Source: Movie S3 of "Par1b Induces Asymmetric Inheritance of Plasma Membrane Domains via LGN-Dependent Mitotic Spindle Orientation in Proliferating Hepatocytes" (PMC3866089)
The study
The authors ask how the direction of cell division relates to apical-basal polarity in liver cells, using liver tissue and cultured cell lines, and test what the proteins Par1b and LGN do in it.

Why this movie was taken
It is part of the basic description of division in unperturbed cells. HepG2 cells (a human hepatic line that forms small apical lumens between neighbouring cells) stably express ABCB1-eGFP (green), an apical membrane protein that marks the apical, bile canaliculus-like domain and lumen. The grey image appears to be transmitted light; the paper does not say. There is one panel and no drug or knockdown. Cells were grown for 2 days, then filmed on a spinning disk confocal, 7 min per frame, played at 30 frames per second. The file repeats frames (427, about 190 distinct), so total duration is unsure. No clock or scale bar is visible in the first and last frames. According to the caption, black arrowheads added by the authors point out cells of interest.

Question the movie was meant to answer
When a polarized HepG2 cell divides, what happens to its ABCB1-eGFP-marked apical domain and lumen?

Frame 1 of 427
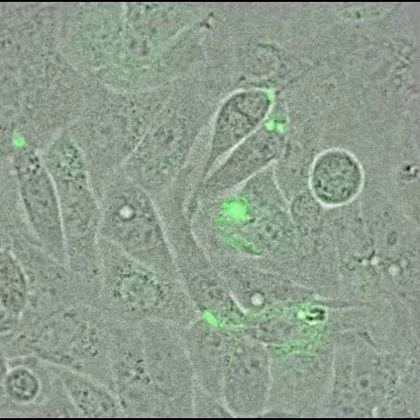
Hepatocyte-type cells place their apical surface on the side, where two neighbours meet: each contributes a patch of membrane to a small lumen sealed by tight junctions, the culture equivalent of a bile canaliculus. ABCB1, an efflux pump, is delivered there from the Golgi directly or through apical recycling endosomes [PMC4582071], so ABCB1-eGFP reports both the apical surface and pump still in transit. Division challenges this arrangement, because a cell that rounds up must keep, dismantle or share out an apical domain that it holds jointly with a neighbour.

At the start, most cells are spread, in interphase and in contact, and only some express the reporter strongly. Several concentrate ABCB1 in compact spots at their ends or borders, as at the tips of the two elongated cells in the upper centre, which probably are small lumens. The upper of these two has thickened and holds a dark bar across its body, probably a metaphase plate, with its ABCB1 patch beyond one end. A broad central cell holds a large, intense accumulation surrounded by puncta; this could be a lumen with a subapical vesicle pool, or an internal store, and one plane cannot decide. Near it, a refractile, rounded cell with only weak ABCB1 signal and no obvious apical patch may be in mitosis, though a loosely attached or dying cell would look similar. No cleavage furrow is visible yet.

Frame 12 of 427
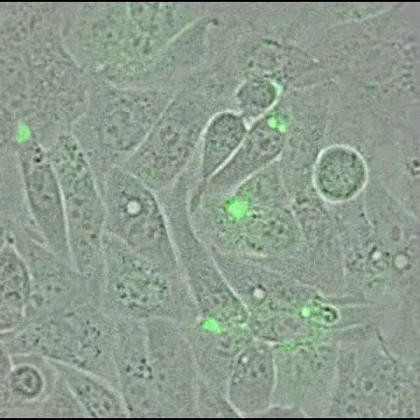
The upper of the two elongated cells goes through anaphase and divides, and its ABCB1 patch goes to only one daughter. Its dark bar gives way to two dark arcs toward the two ends, probably the separating chromosomes, so the spindle lay roughly along the cell's length. By the next recorded time point a constriction has cut across that length, giving a compact daughter at the patch-bearing end and a tapered one behind; this speed fits an actomyosin ring, though neither ring nor spindle is labelled. The patch at the cell's tip persists throughout, stretches briefly along the outer edge of the compact daughter, and stays there; its sister shows no comparable patch in this plane. So the apical domain was not dispersed, and because it sat near one end rather than at the furrow, it was not split.

The adjacent cell keeps its own paired ABCB1 spots, so the local apical contacts probably held. The detached-looking round cell stays round and undivided, leaving its mitotic status unresolved.

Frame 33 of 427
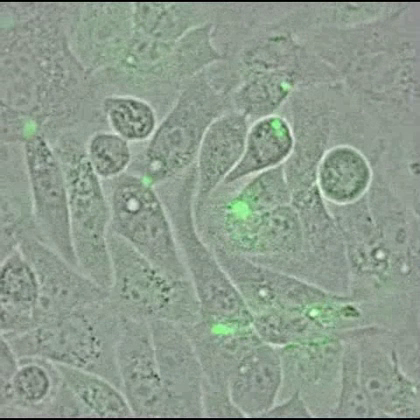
The second elongated cell enters mitosis with its apical domain intact. It draws its body into a smooth, refractile pear shape around the ABCB1-bearing end, still trailing a tapered tail, as expected when cortical actomyosin stiffens and adhesions are released. A dark bar, probably the metaphase plate, then crosses the swollen part with the ABCB1 spots on one side, which predicts a spindle pointing toward them. The spots stay clustered and lie just inside the rounded outline; they could be a lumen against the cell or internalised membrane. It has not cleaved.

The earlier daughters flatten back into the layer, and the upper one keeps ABCB1 at its outer edge, so the one-sided inheritance outlasts cytokinesis. To their left, a spread cell retracts, rounds and splits into two round daughters. It had no clear ABCB1 patch, so it says little about apical inheritance.

Just below that pair, dispersed ABCB1 gives way to a compact spot where neighbours meet, probably vesicles delivering pump to a new or growing lumen, though a focus shift is possible. The detached-looking sphere has now stayed undivided for about an hour, so it is either delayed in mitosis or rounded for another reason.

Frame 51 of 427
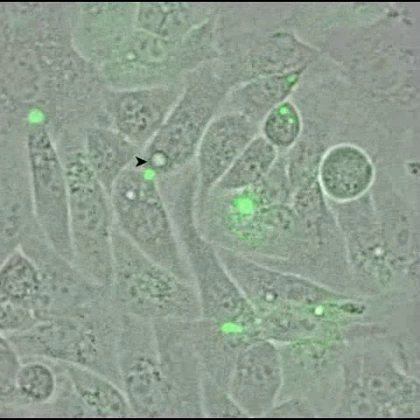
The second elongated cell completes division and, like its neighbour earlier, passes its visible ABCB1 to one daughter. A furrow pinches its pear-shaped body across the long axis within one or two time points. A dark bar in the tapered half could be segregated chromosomes, which would fit a spindle lying along the cell's length, though DNA is unlabelled. The ABCB1 spots stay clustered at the far pole, away from the furrow, so the compact daughter keeps them while its sister shows none in this plane. That sister respreads while the ABCB1-bearing daughter stays round, so re-adhesion is uneven. Whether the spots are a retained lumen or internalised apical membrane remains open.

The two ABCB1-poor daughters to the left flatten back into the layer. Below them, the compact ABCB1 spot persists and looks rounder, favouring a stable apical site over a passing focus shift. The authors' arrowhead now marks the cell above this contact, still spread and undivided, with a refractile vacuole close to the spot.

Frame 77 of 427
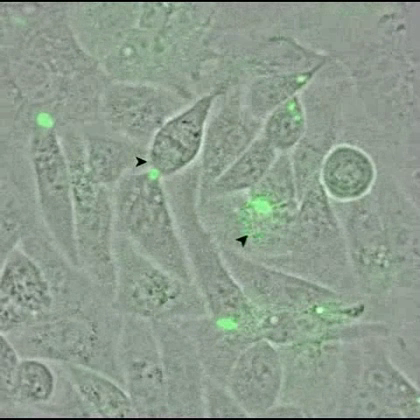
The marked cell now appears to enter mitosis while keeping its apical contact with the neighbour below. It stays spread for most of the interval, then within about four recorded time points its body shortens and thickens into a refractile teardrop, with a thin tail at the far end. The end facing the neighbour stays fixed at the compact ABCB1 spot, which neither disperses nor enters the cell. Tight junctions and the actin belt around a small shared lumen probably hold this site while adhesions elsewhere loosen. The neighbour remains spread, so its half of the contact may help stabilise the lumen. A faint bar across the teardrop could be aligned chromosomes, predicting a spindle pointing toward the apical spot, but no furrow is visible. The vacuole near the spot fades from view; it carried no clear ABCB1.

The earlier ABCB1-bearing daughter finally flattens, with its spots still clustered. The newly marked central cell remains spread, its ABCB1 accumulation still ringed by puncta.

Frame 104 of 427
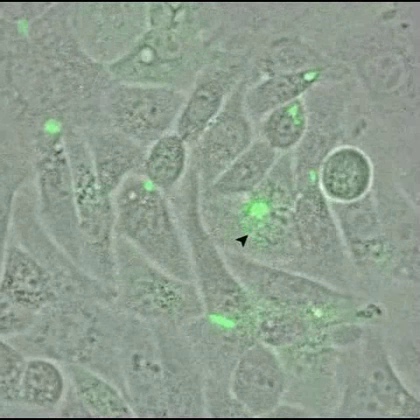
The marked cell divides end to end, and the apical site it shares with the neighbour below stays with the daughter next to it. The teardrop lengthens, pinches across its middle and separates into two bodies within about two recorded time points. This bears out the spindle axis predicted from the bar, with one pole probably facing the lumen. Because the furrow forms far from the ABCB1 spot, the spot is neither cut nor dispersed, and the far daughter shows none in this plane. The neighbour probably helps hold the site in place through their junctions, so inheritance follows from where the lumen lies relative to the cleavage plane. The far daughter respreads first, while the lumen-bearing one stays compact, as in the second division.

A faint ABCB1 spot strengthens beside the detached-looking sphere, perhaps a new apical site, or one moving into focus. The marked central cell stays spread and undivided around its ABCB1 accumulation.

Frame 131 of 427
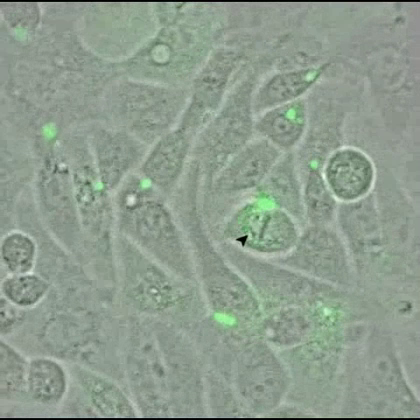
The marked central cell enters metaphase with its apical domain intact. Within a few recorded time points it rounds up, and a dark bar, probably the chromosome plate, sharpens inside it. The large ABCB1 accumulation now sits at the rounded cell's border with the neighbours above, favouring a shared lumen over an internal store, while puncta, probably vesicular pump, remain in the cytoplasm. The bar points roughly toward the lumen, so the spindle should lie across that direction. Unless it rotates, the furrow would run toward the apical domain and could give both daughters access to it, unlike the earlier divisions.

The cell beneath the detached-looking sphere shows the earlier pattern: it thickens, forms a crosswise bar and cleaves end to end, leaving the ABCB1 spot at the tip of the smaller upper daughter. To the far left, a cell without a clear patch divides into two round daughters. Elsewhere, a compact spot emerges and persists among dispersed puncta, suggesting apical delivery continues in interphase cells.

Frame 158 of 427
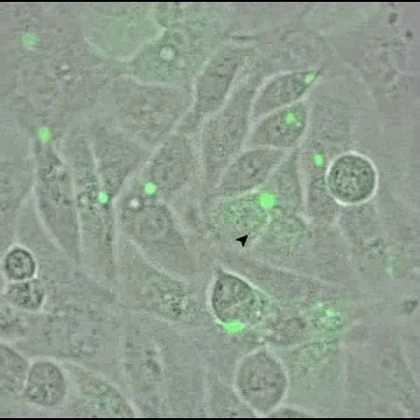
The marked central cell divides with its furrow meeting the apical domain, as the metaphase plate predicted. The dark bar splits into two parallel bars that move apart to either side of the cell, so anaphase runs past the lumen rather than toward it. By the next recorded time point a cleft separates side-by-side daughters, its upper end reaching the ABCB1-rich lumen; the lumen lies about 70° off the line joining the daughters. The lumen is neither dispersed nor visibly cut in two. As the daughters flatten, their new border still runs up to it, so both could border it, although it sits mostly against the left daughter. That daughter also receives more ABCB1 puncta, which already lay mainly on its side of the plate. Vesicular pump may therefore be shared unequally even where the furrow meets the lumen; equal access to the lumen itself is not shown.

Below, an elongated cell retracts toward its ABCB1 patch and rounds into a teardrop, probably entering mitosis. The patch stays at its edge, consistent with a junction-held apical contact. Another cell beneath it rounds up without a clear patch of its own; neither has cleaved.

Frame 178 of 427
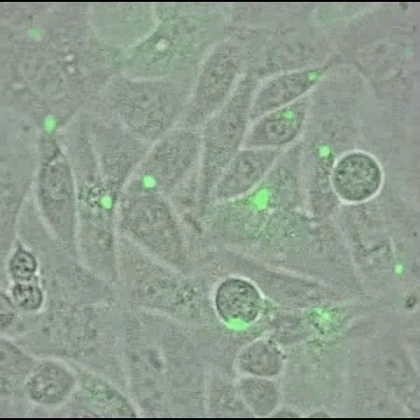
The lower teardrop cell finishes rounding, probably early in mitosis, while its apical patch stays anchored. Over several time points it pulls in its upper tip until it is nearly spherical, leaving a puncta-rich strand on one side, which may be its own retraction tail or a neighbour's edge. The ABCB1 patch becomes a cup against its lower edge, as if cortical tension reshapes an apical surface that junctions hold in place. No plate or furrow is visible, so the division axis cannot be predicted.

The cell beneath cleaves within about one time point into two patch-free daughters, which then begin to flatten.

Between the flattening central daughters the border fades and ABCB1 puncta look more evenly spread, so the vesicle imbalance I described may be temporary. The lumen stays intact but elongates; which daughters border it is now unclear. At the far right, scattered ABCB1 gives way to a compact spot, probably another apical site forming, though a focus change is possible.

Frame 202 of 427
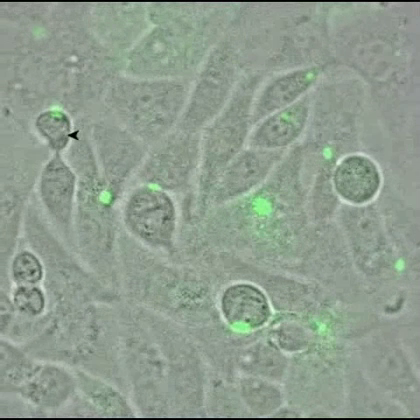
The newly marked cell divides end to end, leaving its apical domain with one daughter. It shortens into an oval while its ABCB1 patch stays at the upper tip, briefly drawn out as the body withdraws, as expected if junctions to a neighbour hold that end. A crosswise dark bar, probably the metaphase plate, appears with the patch beyond one pole. The bar then gives way, and within about two recorded time points a furrow separates the halves. ABCB1 caps the far pole of the round upper daughter; its sister, still joined by a thin bridge, respreads first and shows none. This repeats the asymmetric pattern, with the spindle aimed at the apical site.

Nearby, it is the turn of the neighbour that shared the first marked cell's lumen: it rounds beneath the same ABCB1 spot, which flattens into a cap as if pressed by cortical tension. An oblique dark line may be its plate. This lumen has thus already outlasted one partner's division and now faces the other's. The lower rounded cell remains uncleaved, its cup anchored; curved lines inside it leave its axis uncertain. The central lumen rounds up again, so its elongation was temporary.

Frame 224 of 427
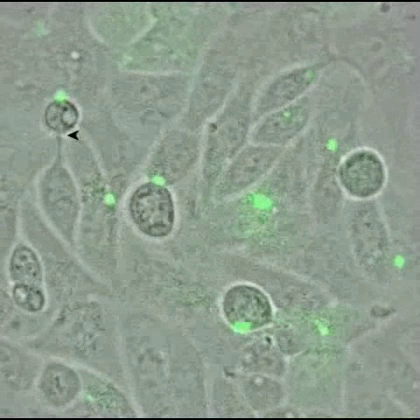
The cell rounded beneath its ABCB1 cap passes from metaphase into anaphase with one spindle pole facing the apical domain. Its dark bar, now recognisable as the probable chromosome plate, persists for several time points, lying obliquely but mostly across the line to the cap. At the end the bar disappears, the cell lengthens toward the cap, and dark bands appear near both ends, probably separating chromosomes. No furrow is visible yet; one midway would leave the lumen with the upper daughter, still facing the cell above that kept its own share of this lumen when the first marked cell divided.

In the pair that just divided, the bridge thins and stretches as the upper daughter moves away, probably a midbody stage before abscission. Its ABCB1 bulges as a compact spot beyond the daughter's outline, favouring a lumen held at a neighbour's junction over internalised membrane.

The lower rounded cell keeps its cup but still shows no plate, so it may be delayed or not in mitosis.

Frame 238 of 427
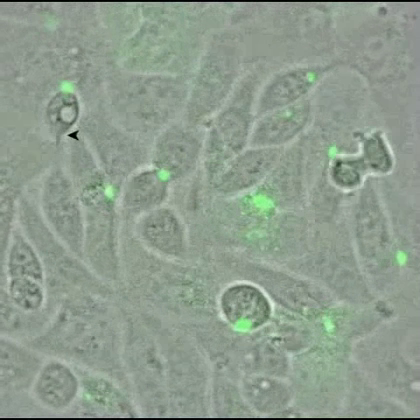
The cell under its ABCB1 cap completes the division its anaphase predicted, and the apical site stays with the upper daughter. A furrow midway between the separating dark bands cuts it in two within about two recorded time points. The cap briefly stretches, then tightens into a round spot between that daughter and the neighbour above, so junctions probably hold the lumen while relaxing cortical tension lets it regain shape. The sister, with no visible ABCB1, flattens alongside. Both cells that shared this lumen have now divided, several hours apart, and it has survived each time.

The detached-looking sphere finally squares off, lengthens and constricts into two lobes, after about 9 h of rounding. This could be delayed cytokinesis; the irregular, bleb-like edges leave a dying cell possible. One lobe lies beside the nearby ABCB1 spot.

In the marked pair, the bridge fades to a stub, suggesting abscission, and the upper daughter keeps its spot. The lower rounded cell holds its cup uncleaved.

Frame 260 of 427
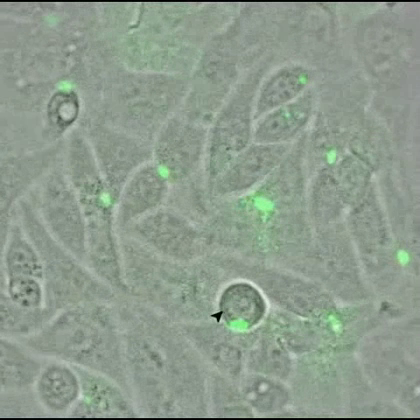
The detached-looking sphere completes cytokinesis and both daughters rejoin the layer, so it was a living cell in a very prolonged division and the dying-cell reading can be dropped. Its two lobes round up as separate bodies, then lose their refractile edges and flatten within a few recorded time points, as expected when cortical tension falls and adhesions re-form. The neighbouring ABCB1 spot stays compact next to the nearer daughter. Whether it is that daughter's own apical site or belongs to adjacent cells remains unclear, so this division says little about inheritance.

The pair below the persistent apical spot also spreads, the ABCB1-free sister most, while the lumen stays with the upper daughter. Around the central lumen, the cloud of puncta thins to a narrow trail leading to it, probably vesicular pump returning to the apical surface after mitosis, though a focus drift could contribute.

The lower rounded cell, now marked, keeps its ABCB1 cup anchored at its edge. It still shows no clear plate or furrow, so its division axis remains open.

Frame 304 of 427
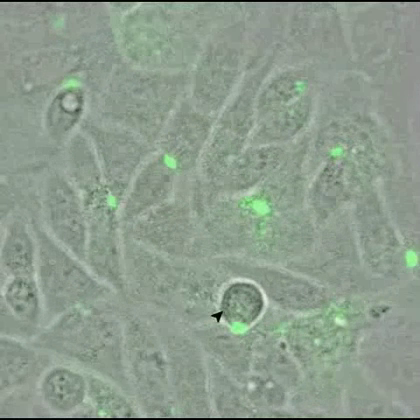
No cell divides in this interval, so it mainly shows how stable apical domains are between divisions. Most compact ABCB1 sites, including the lumen that survived both partners' divisions and the central lumen with its trail of puncta, hold their places among slowly shifting neighbours, probably because junctions anchor them while membrane traffic renews the pump. Not all last: the spots inherited by the compact daughter of the second elongated cell break up into faint puncta while neighbouring spots stay sharp, so inherited ABCB1 can still be dismantled in interphase. Since those spots lay inside the cell's outline, they may have been an internal store rather than a shared lumen.

The marked cell stays round with its ABCB1 anchored, far longer than most other divisions took, so it is either delayed in mitosis or rounded for another reason. Late on, its lower edge narrows toward the apical site and its cup contracts into a smaller, rounder patch, perhaps as cortical tension shifts; there is still no clear plate or furrow.

To its right, a neighbour's compact ABCB1 spot gives way to widely scattered puncta without any division. Apical pump may be returning to vesicles as that site breaks down, though focus drift is possible. At the upper left, the compact vacuolated cell broadens and re-adheres beneath its persistent ABCB1 cap.

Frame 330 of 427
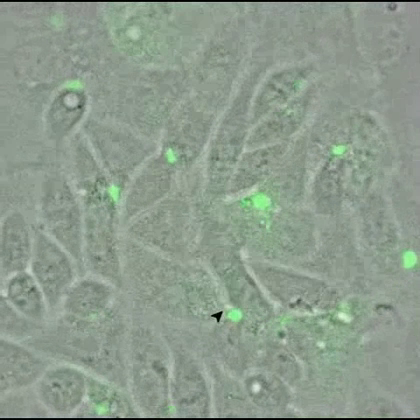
The marked cell finally divides, so its long rounding was a prolonged division, and its apical domain survives it. The cell turns angular, then within about two recorded time points separates into two daughters. As the cleft appears, the ABCB1 domain lies at its lower end, about 70° off the line joining the daughters and close to both, much as in the central division. So the furrow plane runs toward the domain yet leaves it whole. The upper daughter quickly stretches away along a narrow track, perhaps following retraction fibres left at rounding, as other mitotic cells do, and the domain stays against the lower one, which remains round for several more time points and then flattens. Meanwhile the cup becomes a round spot, as if falling cortical tension lets a junction-held lumen regain its shape. The division geometry would have allowed sharing; with both cells spread, whether the upper daughter keeps access is unclear.

To the far left, another cell rounds, divides and starts to respread; it has no compact patch, only a faint ABCB1 cluster along its lower border, which ends beside one daughter. The neighbour's scattered puncta have not re-formed one compact site, making a brief focus shift less likely.

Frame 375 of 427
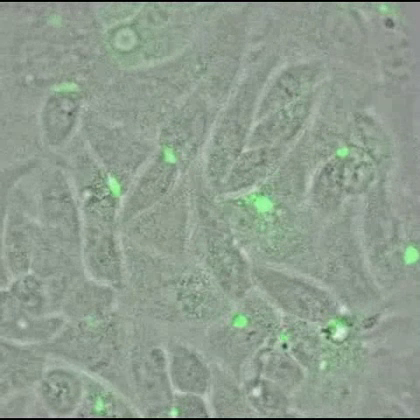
A cell at the lower edge divides end to end, and the nearby ABCB1 spot stays intact beside one daughter. The cell rounds and holds a crosswise dark bar, probably the metaphase plate, for roughly 50 min, which sets the spindle roughly along the line to the spot. It then separates into two round daughters within two to three time points. The lower daughter lies against the spot, while the upper shows no ABCB1 and soon flattens. The field edge cuts off the lower side, so whether this spot was the mother's own apical site is only probable.

The previously marked lumen stays compact after its neighbours have spread, supporting junctional anchoring through division and re-adhesion. In contrast, the small patch kept by one daughter of the first elongated cell fades into faint puncta, a loss long after division rather than during it.

To the lumen's right, the scattered ABCB1 partly re-concentrates into a small focus and a rim around a refractile vacuole. That cell is probably rebuilding apical surface, so the dispersal I described was not permanent; one plane cannot tell a lumen from an internal vacuole lined with apical membrane.

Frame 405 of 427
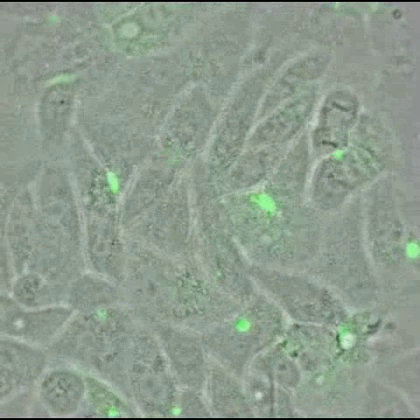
A cell at the upper right enters anaphase with one spindle pole facing the apical site below it. Within about two recorded time points its body becomes a refractile, lengthened shape containing two separated dark bars, probably the segregating chromosome sets. The lower bar lies close to the compact ABCB1 spot and the upper far from it, and the flanks begin to indent between them. A furrow there would leave the spot whole beside the lower daughter, but cleavage is not complete. Whether the dividing cell contributes membrane to this lumen is only probable.

Left of the central lumen, the apical site that outlasted both of its partners' divisions collapses into faint puncta within a single recorded time point, about 7 min, without a division there. So abrupt a loss suggests that the lumen emptied or lost its seal, more than gradual retrieval of membrane, though neither is reported here; neighbouring spots stay sharp, so general focus drift is unlikely, while local movement is possible.

The lower-edge daughters flatten while their neighbouring spot persists. The small focus I read as rebuilding apical surface loosens again, but the ABCB1 rim around the vacuole endures.

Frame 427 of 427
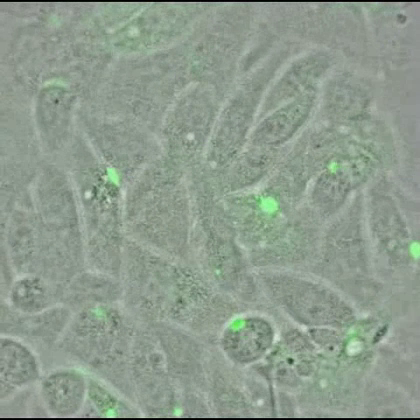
The upper-right cell completes the division its anaphase predicted, and the ABCB1 spot stays whole beside the lower daughter. A furrow separates the halves within about one recorded time point; both then flatten within a few more, while the spot shifts slightly with them. Junctions probably hold the lumen through this shape change, and the far daughter again shows no compact apical site.

Beside the previously marked lumen, another cell rounds into a smooth sphere, probably entering mitosis. Its ABCB1 domain neither disperses nor detaches, but flattens from a round spot into a patch against the cortex, the same reshaping seen under earlier rounding cells. It may be a neighbour sharing this lumen, since the previous daughters formed only recently. No plate is visible, so its axis stays open. At the lower left, a patch-free cell also rounds.

The spot lost left of the central lumen has not re-formed, favouring real disassembly, while a faint site at the lower left strengthens among dark granules and a tiny new focus appears below the central cells, so apical sites are also still forming. Overall, visible apical domains persist through mitosis and usually pass to one daughter; the central and lower marked divisions, whose furrows ran toward the lumen, left shared access possible.

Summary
HepG2 cells hold small apical lumens at lateral contacts, and ABCB1-eGFP marks both these sites and pump in vesicles. The file holds 144 distinct time points, about 17 h at 7 min each. Cells divided throughout: they rounded, often formed a dark bar (probably the metaphase plate), and cleaved within about 7–14 min. Their ABCB1 domains stayed put. Most sat beyond one end of the dividing cell, so the furrow missed them and one daughter kept the site (frames 12, 51, 104, 202, 238, and probably 375 and 427). Two marked cells differed: in the central cell (frames 131–158, about 5–6 h) and the lower cell (frame 310, about 12 h) the lumen lay some 70° off the division axis, at the end of the cleft. Under rounding cells, some domains flattened into caps or cups, then became compact again, probably as junctions anchored them against changing cortical tension. One lumen survived the separate divisions of both cells that shared it (about frames 87 and 226–230). Between divisions most sites were stable, but some dispersed hours later and others newly formed. By the end, another cell was rounding with its domain intact.

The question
Visible ABCB1-marked domains persist through division, neither dispersing nor being cut, and usually stay with one daughter. The movie shows persistence clearly and one-sided inheritance fairly clearly: frames 77–104, 178–202 and 202–238 follow cells from rounding to separated daughters. The central division (frames 131–178) and the lower one (frames 304–330) are exceptions whose furrow ran toward the lumen and may give both daughters access, but this is not shown. Persistence through division does not make a domain permanent: the ABCB1 sites inherited in the first two divisions had faded by about frames 286 and 340. Overall the answer is partial. One plane could hide a sister's smaller apical patch, some cells express little reporter, and no junction marker shows who borders each lumen. Spindle orientation toward the lumen is inferred from bars and furrows, and the causes of anchoring are untested.

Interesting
1. The ABCB1-free daughter often respreads before its lumen-bearing sister (frames 51, 104, 202, 260, 330). Apical inheritance might delay re-adhesion, or the daughters may simply differ in free space. Moderately sure of the pattern, unsure of the cause. Test: label focal adhesions and retraction fibres, and compare pairs on uniform micropatterns.

2. Two cells stayed round for many hours before dividing: the lower cell (rounding from about frame 143 to cleavage at 310, roughly 6.5 h) and the sphere (frame 1 to 238, roughly 9 h). A checkpoint delay, light damage or premitotic rounding could explain this. The delay is clear; its mitotic nature is not. Test: film H2B and tubulin reporters at several light doses, with checkpoint inhibition.

3. The lumen that outlasted both partners' divisions, compact from about frame 33, lost its ABCB1 spot within one 7 min step between frames 402 and 405, without a visible division there, and had not re-formed by frame 427. It may have emptied, lost its seal or been internalised. Moderately sure, since neighbouring spots stayed sharp. Test: z-stacks with ZO-1, a luminal dye and endocytosis inhibitors.

